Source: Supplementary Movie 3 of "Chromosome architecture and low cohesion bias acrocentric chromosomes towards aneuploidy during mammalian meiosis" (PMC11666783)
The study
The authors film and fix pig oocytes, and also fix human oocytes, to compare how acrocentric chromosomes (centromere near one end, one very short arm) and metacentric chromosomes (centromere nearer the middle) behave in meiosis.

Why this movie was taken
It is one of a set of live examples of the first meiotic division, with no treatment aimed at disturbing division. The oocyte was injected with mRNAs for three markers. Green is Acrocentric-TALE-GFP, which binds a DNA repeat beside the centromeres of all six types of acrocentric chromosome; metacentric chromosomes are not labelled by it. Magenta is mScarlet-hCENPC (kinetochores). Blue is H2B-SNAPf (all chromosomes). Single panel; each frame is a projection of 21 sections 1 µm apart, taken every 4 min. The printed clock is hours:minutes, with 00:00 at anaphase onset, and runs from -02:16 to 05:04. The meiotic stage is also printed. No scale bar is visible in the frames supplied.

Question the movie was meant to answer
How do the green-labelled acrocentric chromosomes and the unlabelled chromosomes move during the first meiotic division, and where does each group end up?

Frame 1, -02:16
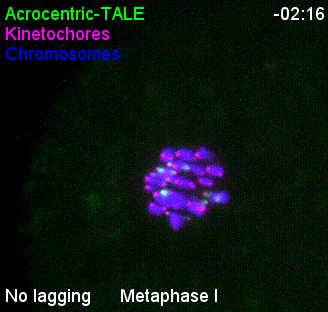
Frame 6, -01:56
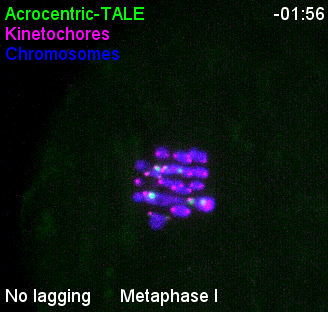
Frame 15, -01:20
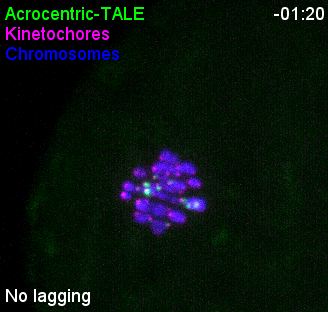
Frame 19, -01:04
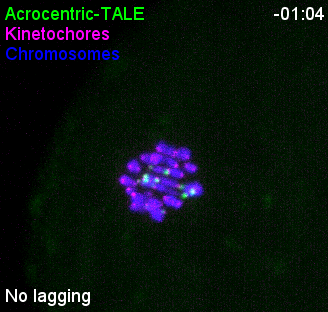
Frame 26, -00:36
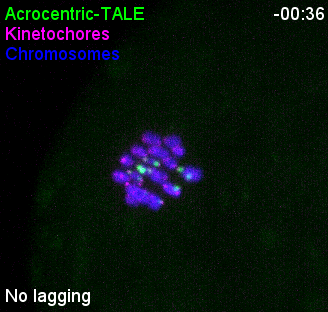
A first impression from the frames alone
An off-centre acrocentric bivalent with one drawn-out centromere appears to foreshadow which homologue will trail. From the first frame, the edge bivalent lies outside the group on the deeper-pole side. It has two unequal TALE foci: one embedded in H2B and one standing out toward the group with little H2B around it. At 00:04 the homologue on the cell-edge side, the side the drawn-out focus faced, starts behind its set. It joins by about 00:20 with one long arm extended behind it. Inference: the bivalent was bioriented but seated toward the deeper pole, so the homologue bound for the far pole was stretched more and had farther to go. The delay would then come from starting position and not from slow movement or faulty attachment. A visible predictor of a trailing chromosome two hours ahead would be useful, because the 'No lagging' label would hide it.

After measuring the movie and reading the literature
Off-centre chromosome trails, but is not slow
In one pig egg cell, a chromosome pair that sat to one side of the dividing group for over an hour gave one partner that trailed in division because it began farther back, since in the flattened images it moved at least as far as its three trackable neighbours once separation was under way.

This is one chromosome pair in one pig oocyte, seen in flattened images. Attachment and depth cannot be tested.

An acrocentric pair sits outside the metaphase group, on the side away from the cell edge. Its two centromere marks can be followed separately in 26 frames, from about -01:44 to -00:04. One mark (B) lies in a round chromosome body; the other (A) faces the group and has less chromatin around it in all 26 frames. A third mark (C), on a neighbouring pair, overlaps them in the first eight frames, so the reader's 'from the first frame' applies to the round body only.

At anaphase A goes to the cell-edge pole and B to the egg pole, joined at 00:04 by an arc of chromatin. A trails. Its gap behind its set is 22 px just before anaphase, 26 px at most, 16 px at 20 min and 13 px at 36 min. Because the spindle axis is estimated, the first value could be 13-30 px.

Two results run against a pure position account. A lost 1.6-4.7 px in the first eight minutes, depending on the axis, so 74-95% of the largest gap existed beforehand. And in Movie 5, the only other traceable laggard, the chromosome started behind but also fell further behind, from 28-37 to 46 px. In favour, from 00:04 to 00:36 A moved farther than three of three trackable neighbours on axes of 0-40 degrees, and than two of three at 50 degrees. Of seven resolved marks on the egg side just before anaphase, A alone was traced to the opposite pole, though the crowded central marks are linked with less certainty. So a position-set lag is the best reading for this cell, not a rule.

Two of the reader's ideas fail. The pair was not drawn out: its marks are 11.9 px apart against 17.5 px in the one other measurable pair. And chromatin-poor placement does not predict trailing: C became as bare and did not trail.

The paper reports that acrocentrics sit farther from the plate and lag more, shows this very oocyte as its 'No lagging' example, marks the same arrangement elsewhere and explains lagging by wrong attachment. I did not find one pair's offset linked to its later speed. Tracking studies in human mitosis and mouse meiosis II name short centromere distance as the main warning sign; this pair looked short too, so weak tension remains a live rival. What is left is a modest example that argues for scoring 'started behind' apart from 'moved slowly', to be tested with 3D tracks in many oocytes.

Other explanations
1. Weak tension or a transient wrong attachment of A, corrected in early anaphase. For: the 1.6-4.7 px early growth of the gap; short A-B distance; published links of short centromere distance to lagging. Against: no slow movement after 00:04. About 0.25; may coexist with position.
2. Tilt in depth makes the pair look short and inflates the projected gap. For: the round H2B body and no z. Against: A stays off-plate for 26 frames while the array turns. About 0.1 as the whole cause, likely a contributor.
3. Mispairing. Against: 26 frames of co-movement, the shared arc and opposite fates. About 0.05.
4. Drag from the long trailing arm. Against: A moves as far as its peers or farther while the arm trails. Under 0.1; could explain the early loss of ground.

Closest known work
Nearest: PMC8629432 (opened at passages): human mitosis; short intersister distance in metaphase is the main predictor of lazy kinetochores, which are slower and closer to the plate on average; plate distance is weak in the model. Same: metaphase forecast of lag. Differs: here off-plate, not slow after 00:04, meiosis I.
PMC6680117 (opened): mouse meiosis II; 9 of 13 laggard-producing chromosomes lay within the plate; short inter-centromere distance and tilt marked them. Differs: meiosis II, position not the main mark.
PMC8668953 (opened): commentary on the first.
PMC11666783, source (opened in part): off-plate seat and lag as separate statistics, and pictures of both.
Not opened, listing only: PMC6359495, PMC10035514.
Left as new: the per-bivalent link between side of offset, pre-anaphase gap and unslowed movement, in one cell.

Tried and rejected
Tracking A before frame 9 failed (22 px jump) and is not used. The stretch test came out against the reader. H2B-poor placement as predictor was rejected because C shares it and did not trail. CENPC foci were too crowded and dim to pair. Movie 4's laggard could not be traced back. Frame-to-frame linking of the crowded central foci at anaphase onset has steps up to 24 px, so individual speeds were compared only from 00:04. One script failed on import.

